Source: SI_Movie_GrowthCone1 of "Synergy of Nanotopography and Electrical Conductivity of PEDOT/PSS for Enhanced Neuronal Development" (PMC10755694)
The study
The authors coat a grooved polycarbonate template (compact disk, pitch 1.5 µm) with gold and a thin layer of the conducting polymer PEDOT/PSS ("NanoPEDOT"), and test how mouse Neuro2a (N2A) neuroblastoma cells differentiate on it in low serum with retinoic acid, with or without electrical stimulation.

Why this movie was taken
It is a live view of a growth cone, the structure at the distal end of a growing neurite, on NanoPEDOT. The image appears to be plain light microscopy; no fluorescent marker is mentioned. A single small rectangular view sits in a black frame. The paper gives a time scale of about 4 h for its growth cone movies; no clock, frame interval or scale bar is given. Culture day, groove direction in the view and any stimulation are not stated for this movie.

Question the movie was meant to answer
How does a growth cone behave over time on the grooved surface, and how does its movement relate to the groove direction?

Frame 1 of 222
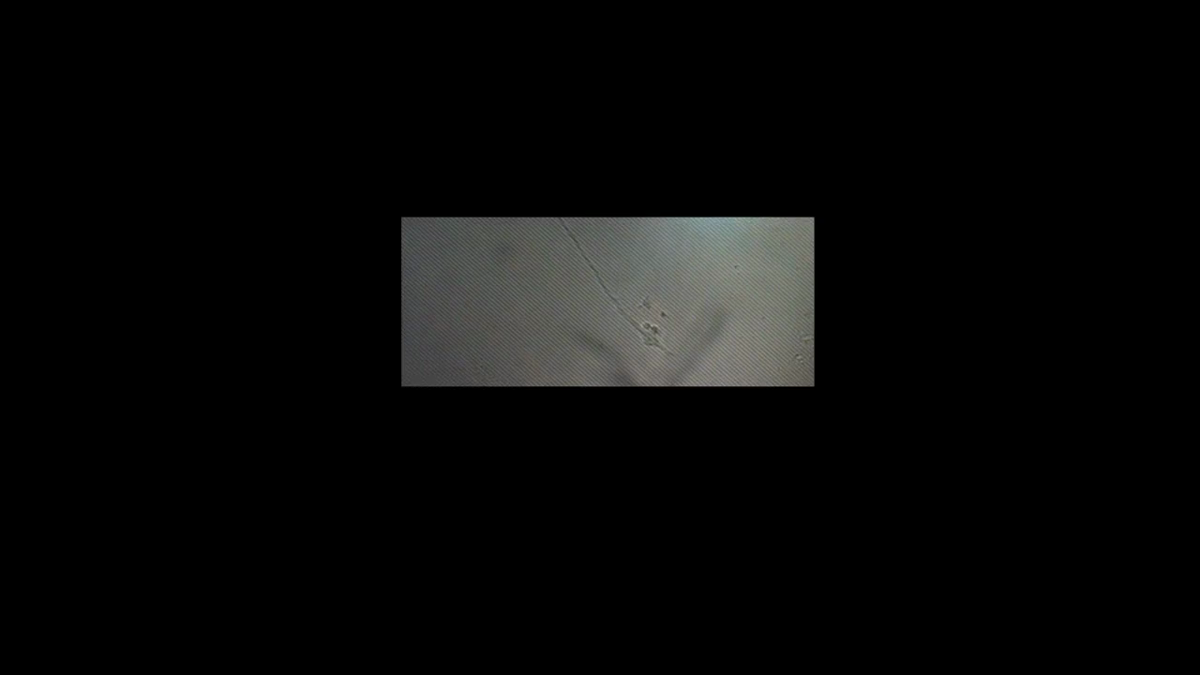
A Neuro2a cell is extending a neurite across grooved PEDOT/PSS, and the growth cone at its end is the part that explores and steers. The thin shaft enters from a cell body outside the view and ends in a broader, irregular swelling spanning several grooves, most likely the growth cone. In growth cones generally, microtubules fill the shaft and central region, while actin drives filopodia and lamellipodia at the margin. Adhesions couple the rearward-flowing actin to the substrate, so protrusions that grip well pull the tip forward and invite microtubules in behind them. Ridges 1.5 µm apart can bias where those adhesions form and how long they grow. Low serum and retinoic acid push these cells from dividing toward making neurites.

The movie asks whether the cone follows the grooves or crosses them. At this moment the shaft crosses the ridges at roughly 15–20°, then bends and lies almost parallel to them for about its last 35 µm, taking the groove pitch as the scale. That aligned stretch starts well behind the swelling and includes the fine process ahead of it. This suggests partial guidance, though one frame cannot show whether the cone is advancing, pausing or retracting. Round, refractile bodies on the cone may be vesicles or attached debris; the small structures beside it could be protrusions or remnants.

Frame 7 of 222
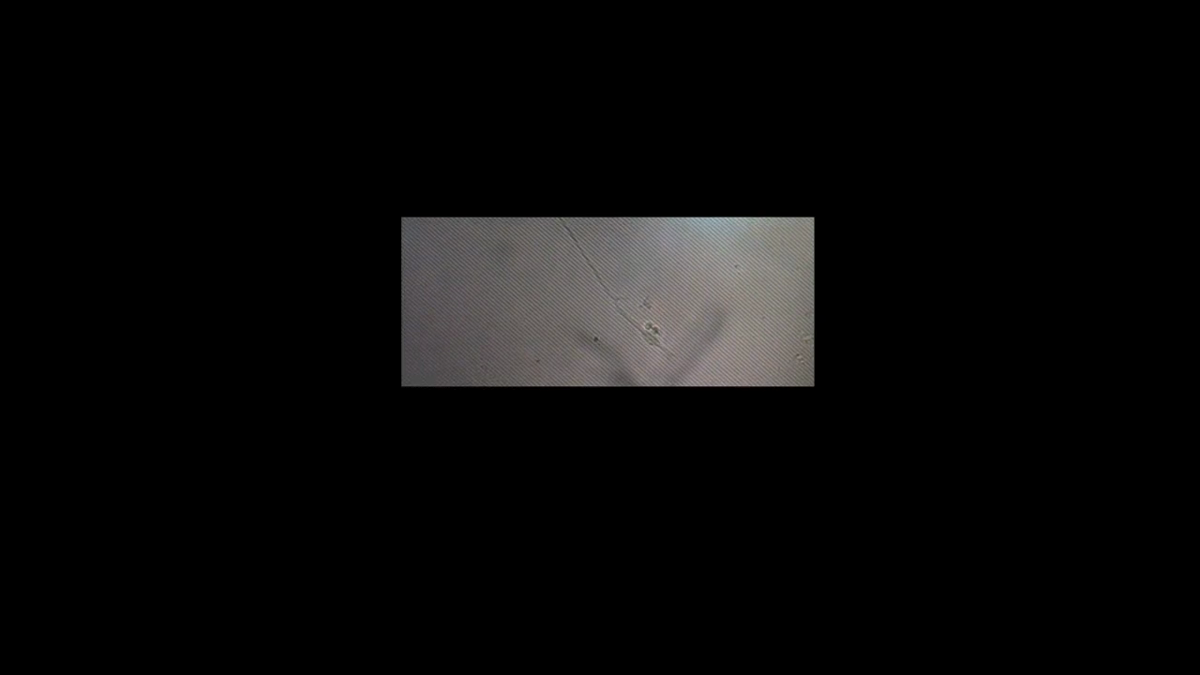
The growth cone holds its ground while the neurite shaft behind it remodels. The cone's swelling and the fine process ahead of it end at nearly the same grooves as before, so there is no clear net advance or retraction. Partway along the shaft, where it turns toward the groove direction, the bend has sharpened into a small kink, and a short, faint projection now reaches sideways across the ridges. This is probably a lateral filopodium or the start of a side branch. In neurites generally, local actin patches push out such protrusions, most of which collapse unless microtubules enter. A new attachment pulling on a shaft under tension could also make the kink, as could slight slippage of the shaft.

One correction: the dark spot beside the cone was probably loose debris, not a protrusion, because it vanishes and a similar speck then drifts away on the shaft's other side. The refractile bodies stay with the cone.

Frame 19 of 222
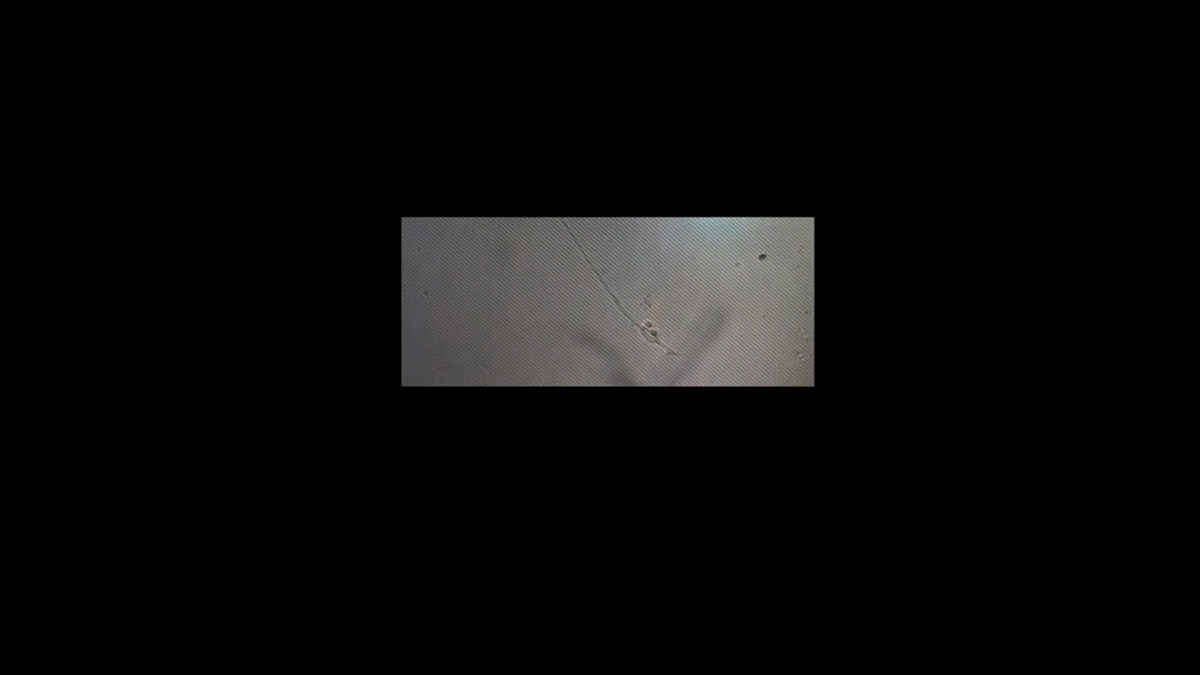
The neurite is pulling itself straight and concentrating its outgrowth at the tip. The kink in the shaft smooths out over this interval, and the sideways projection there fades until it can no longer be made out. That fits a transient filopodium that failed to gain microtubules and collapsed or let go. The shaft is normally under tension from its own actomyosin and the pull of the cone, so losing a lateral anchor would let it spring into a direct line. This weakens the side-branch reading in my earlier note.

The swelling stays on nearly the same grooves, but its two refractile bodies shift relative to each other, so its contents or surface are moving. Late in the interval the leading process becomes more distinct, reaches slightly farther roughly along the grooves, and ends in a small splayed tip, probably new actin-driven protrusion. This could mean the true leading edge lies there, ahead of the swelling. Sharper focus may explain some of the added contrast, including the darker shaft.

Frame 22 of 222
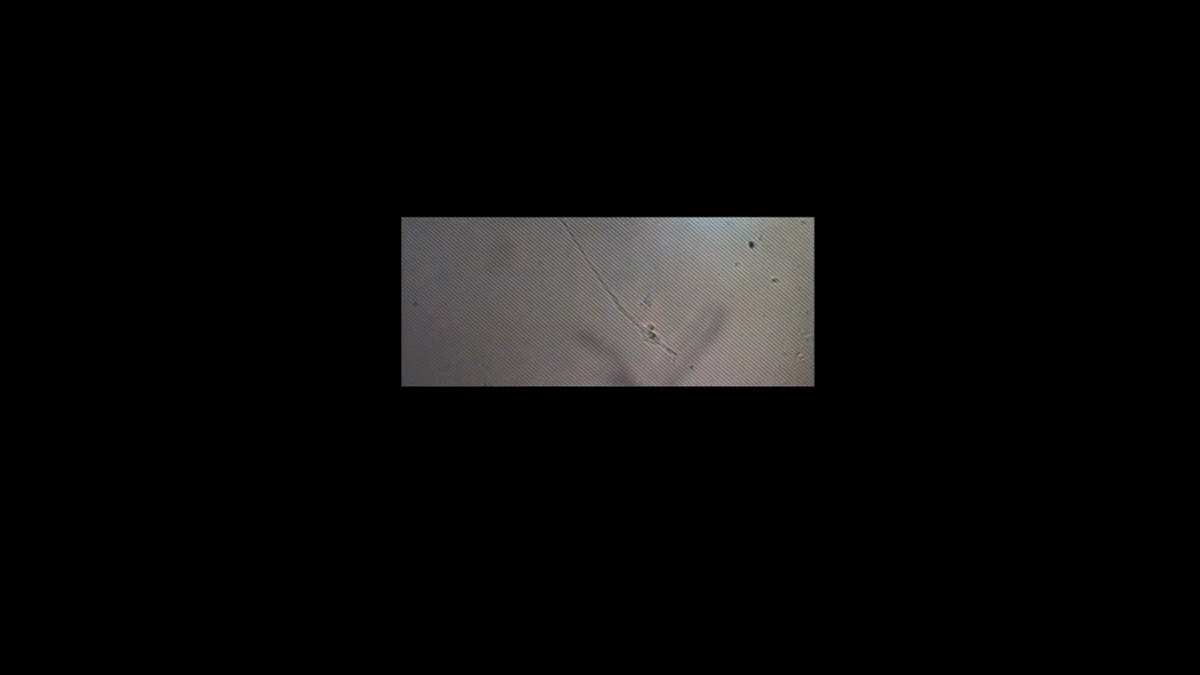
The growth cone is holding its position while its leading process reorganises. The process still ends at about the same place, roughly along the grooves, but the small splayed tip has given way to a straighter, more continuous strand. A faint speck just beside the end could be a short side filopodium or debris. Growth cones commonly probe with several filopodia, then withdraw or merge most of them and keep the better-anchored one. Something similar is probably happening here, with tension drawing the strand taut, although a slight focus change could also hide fine protrusions.

The swelling behind looks a little more compact, and its two refractile bodies have again changed their spacing, so it is still being rearranged without being carried forward. The shaft keeps its smooth course, and the lateral projection has not returned, which supports a transient filopodium over a side branch. The larger changes away from the neurite are loose particles drifting in the medium, not cell behaviour.

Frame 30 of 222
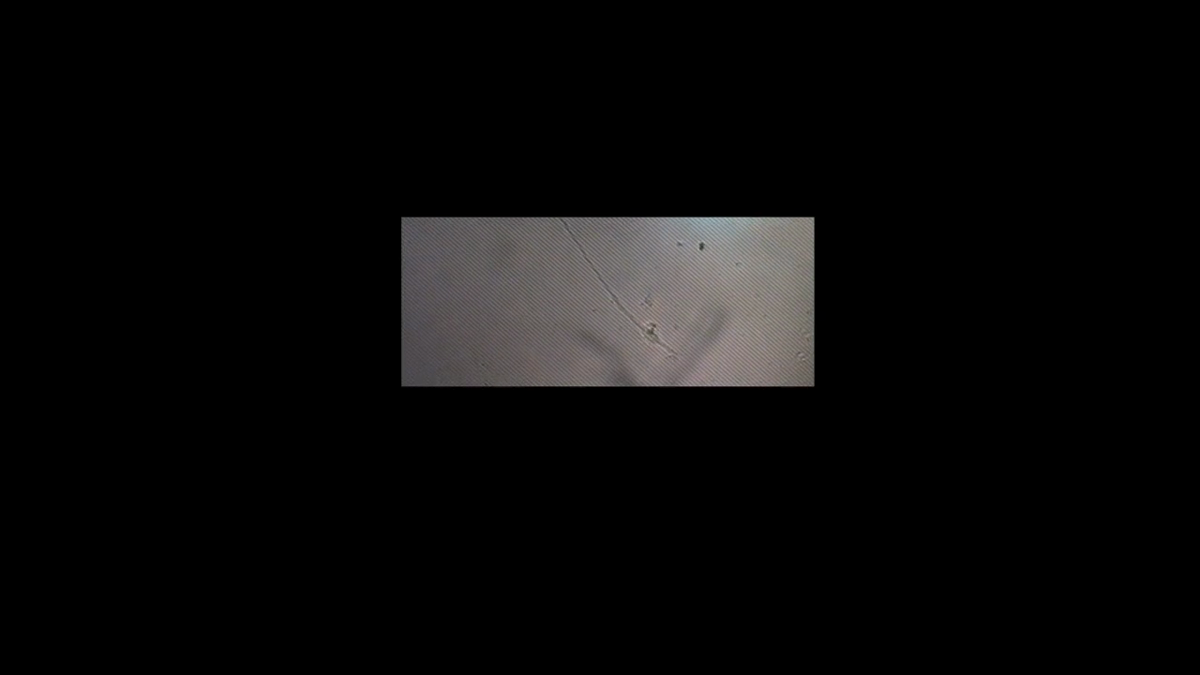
The growth cone is still probing without advancing, and the tip of its leading process has splayed again. The single strand seen before now ends in a small fork, with a short arm angled off the groove direction that persists through the later part of the interval. Its reach is almost unchanged. This is probably a cycle of filopodial extension and withdrawal, in which actin assembly at the tip is balanced by rearward flow and weak grip. The returning fork weakens my earlier idea that the process was consolidating onto one better-anchored filopodium. It also makes the faint speck beside the tip more likely to have been a side filopodium than debris, though focus still limits that reading.

In the swelling, the two refractile bodies draw together into a tighter cluster, so material there keeps rearranging while the swelling stays on the same grooves. The shaft remains straight. A tiny bump appears on it late on, which could be a varicosity, a new protrusion or a settled particle.

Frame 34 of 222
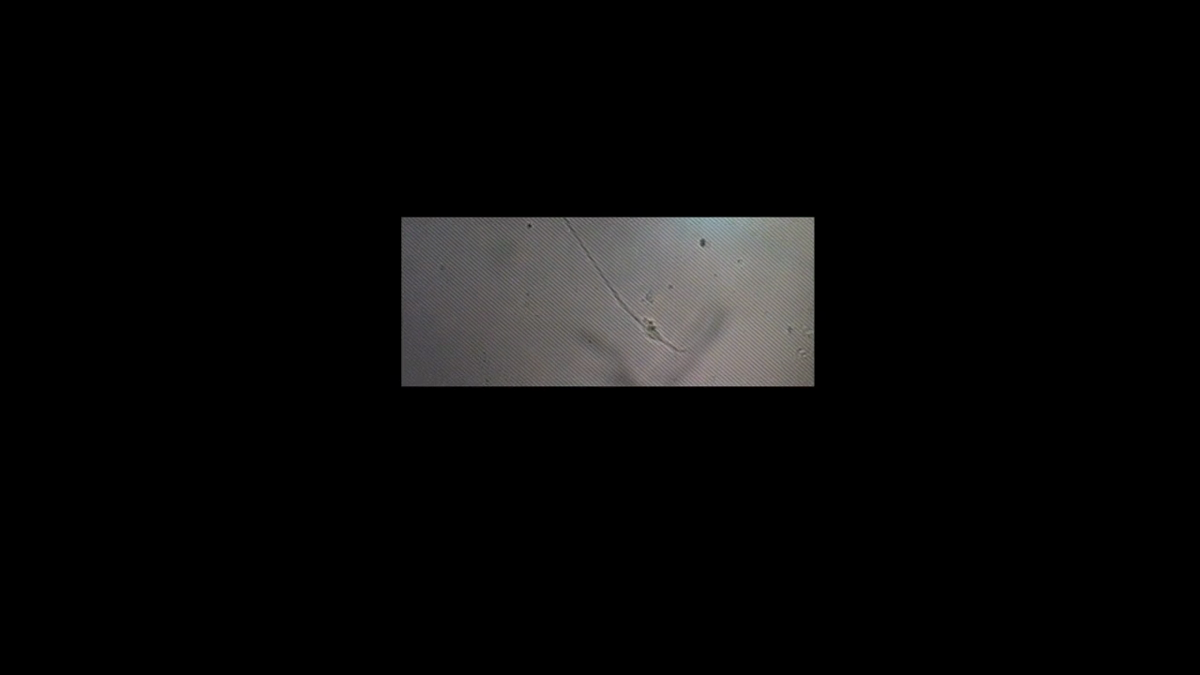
The growth cone's leading process is now gaining ground while the swelling behind it stays on the same grooves. The fork resolves into one continuous strand whose end reaches about 2–4 µm farther and hooks away from the groove direction, crossing ridges at roughly 40°. The strand behind the hook stays within about 10° of the grooves. Most of this change comes early and then persists, so it looks like a real extension, although its small size and changing focus limit the measurement. Probably one filopodium kept growing as the other arm withdrew or merged. The hook suggests that the ridges bias the tip without confining it.

The swelling becomes more tapered toward the strand, and its refractile bodies separate again. Tension or material moving forward could draw it out this way. In growth cones generally, microtubules then enter the anchored protrusion, but they cannot be seen here.

The tiny bump on the shaft has gone, so it was probably a passing particle rather than a varicosity.

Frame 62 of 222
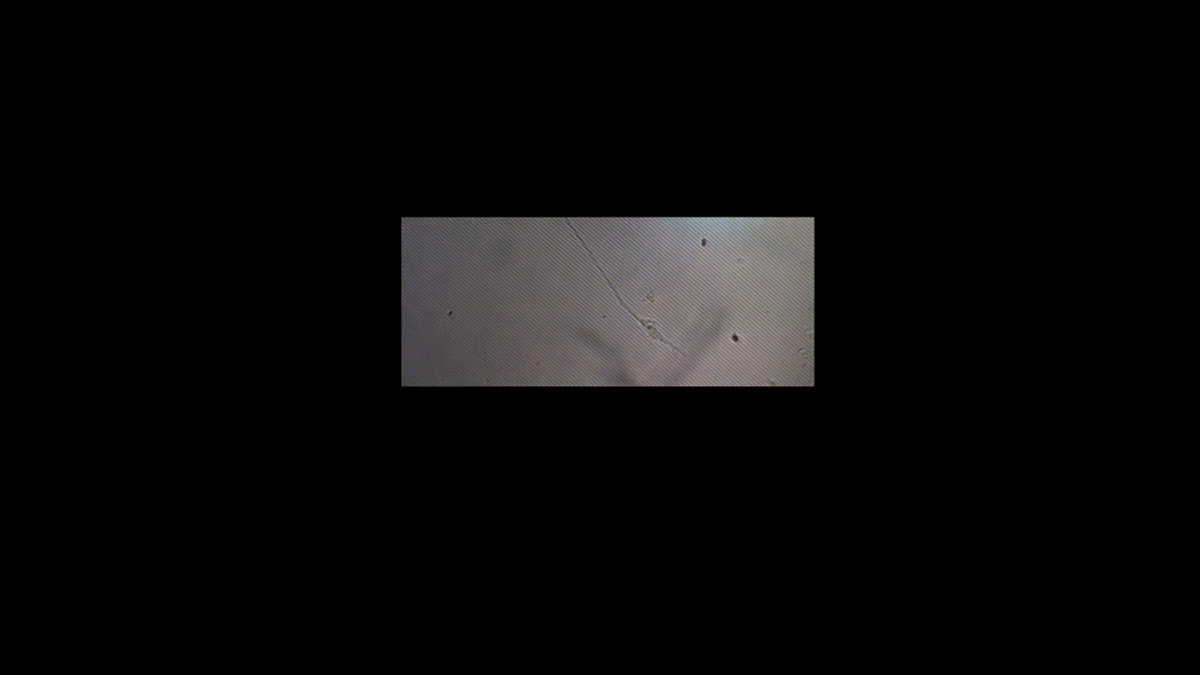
The growth cone first sends one probe across the ridges and then along a groove, loses it, and returns to sampling with side arms. Early on, the hooked tip crosses about two ridges, turns sharply and runs nearly parallel to the grooves as a thin extension about 6 µm long. In the next image that extension is gone and the strand runs straighter along the grooves, ending about as far out as before. This is probably a filopodium that found a groove and extended along it, then lost its grip and withdrew. In a related mouse neuroblastoma line on finer ridges, filopodia that cross the lines are short-lived and scan until they align, while aligned ones are stable (PMC3012734); here, aligning was not enough to make this one last. My last note's gain in reach therefore did not become sustained advance.

Later a short arm appears just behind the tip on the opposite flank, angled steeply across the ridges, and it is still there, fainter, at the end. It is most likely a fresh filopodium, so sampling across grooves continues even while the main strand follows them.

The swelling stays on the same grooves, but its refractile bodies are carried back a few micrometres toward the shaft as they rearrange. Rearward surface or actin flow could do this. By the end the strand looks thinner and beaded, which could mean its contents are redistributing, though softer focus could also explain it.

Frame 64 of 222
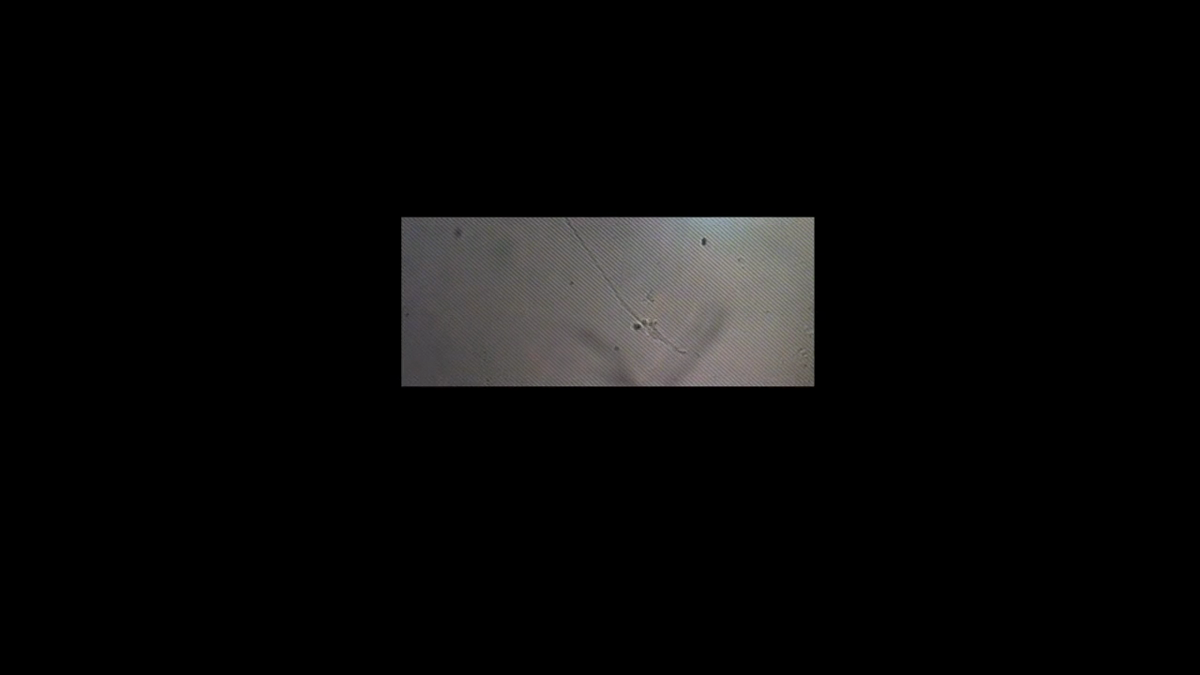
The growth cone again replaces one exploratory protrusion with another while its swelling stays on the same grooves. The steep side arm behind the tip is no longer visible, and the leading strand now ends in a thicker, more distinct tip that turns off the groove direction, much like the earlier hook. Its reach is about the same. Probably the side filopodium withdrew or folded into the main strand while actin built up at the tip, so the cone is still testing routes across the ridges. The strand also looks more continuous, so the thin, beaded look in my last note was at least partly focus or short-lived.

The refractile bodies spread apart along the swelling. A dark body appears against its shaft side, most likely debris that drifted in, since a similar particle vanishes elsewhere and other specks relocate in the same step. That step may span a longer time gap or a disturbance of the medium, so the tip's speed cannot be judged.

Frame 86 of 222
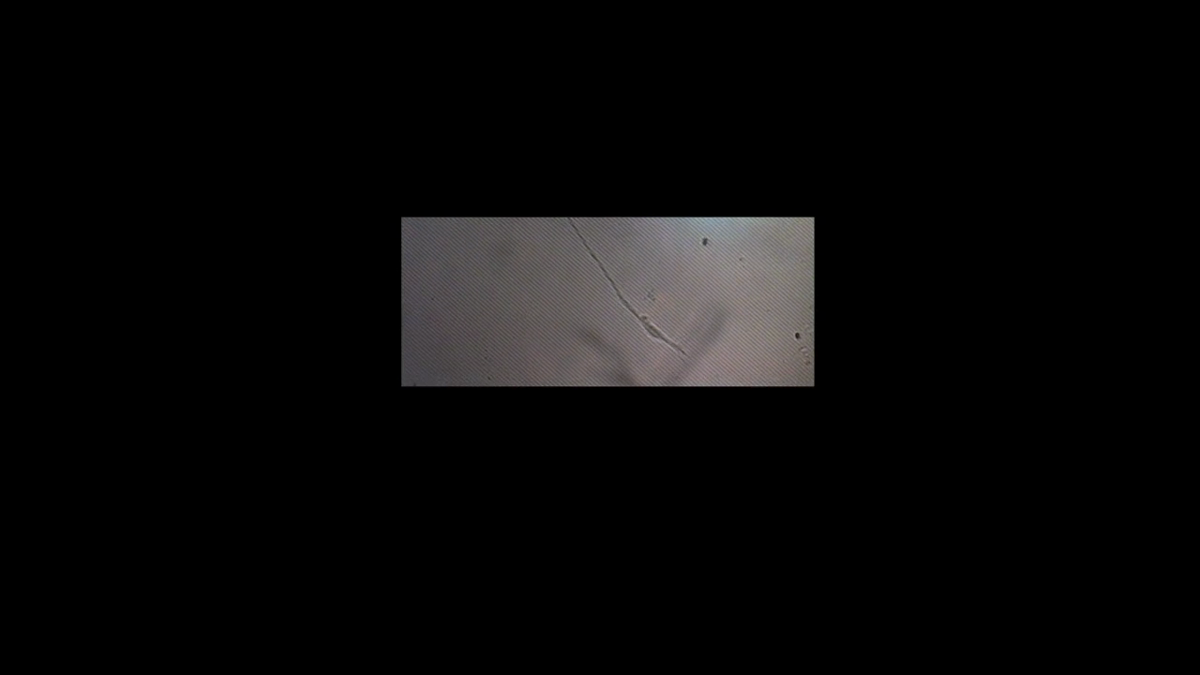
The growth cone drops its off-groove protrusion and streamlines, with swelling and leading process drawing into one slender, tapered line roughly along the grooves. The hook at the tip first swings right round into a short arm angled steeply across the ridges, even pointing somewhat back toward the shaft. It then thins while faint, fine arms fan out ahead of the tip on both flanks, and these mostly fade, leaving a straight strand with almost unchanged reach. Probably these filopodia again failed to hold and withdrew or folded back, so exploration across the ridges continues but has not yet redirected the neurite.

The swelling slims more gradually into a spindle on the same grooves. Its clustered refractile bodies become fewer, leaving one obvious near the shaft junction, which moves slightly farther back toward the shaft. Tension between shaft and tip, loss of lateral adhesions, or microtubule bundling could produce this narrowing; the bodies may have been absorbed, detached or hidden. The shaft and strand also look thicker and darker, but a focus shift could explain much of that, so added material cannot be assumed. The dark body beside the swelling soon leaves, confirming it was debris.

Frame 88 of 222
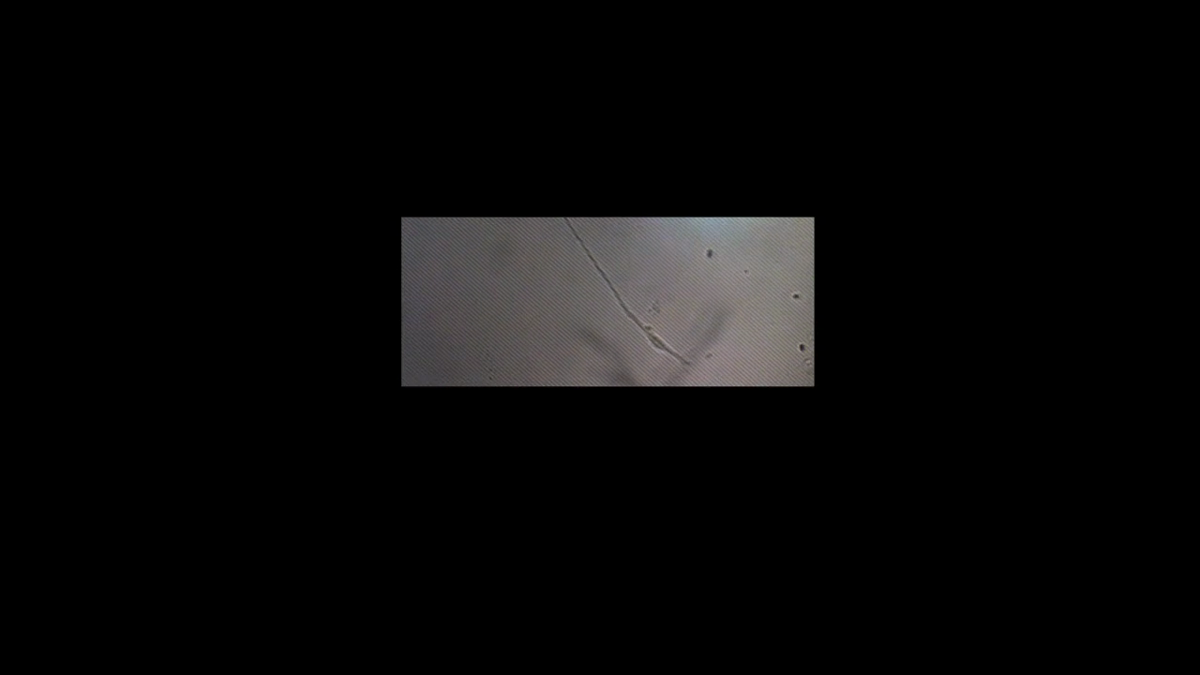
The growth cone has not measurably advanced or retracted. The swelling, leading process and shaft all shift together, by the same amount as the specks stuck to the grooved surface, so the field moved under the microscope and the cone did not travel. Measured against those specks, the swelling keeps its place and the strand keeps its reach roughly along the grooves. The slender, tapered form from my last note therefore survives the shift, and the one obvious refractile body stays near the shaft junction.

The strand's end now looks slightly blunter and may turn a little off the groove direction. This could be the start of another actin-driven probe like the earlier hooks, but it is too small to separate from a focus change. The small body newly seen just beyond the tip is probably debris, since it has no visible link to the strand and another particle appears elsewhere in the same step.

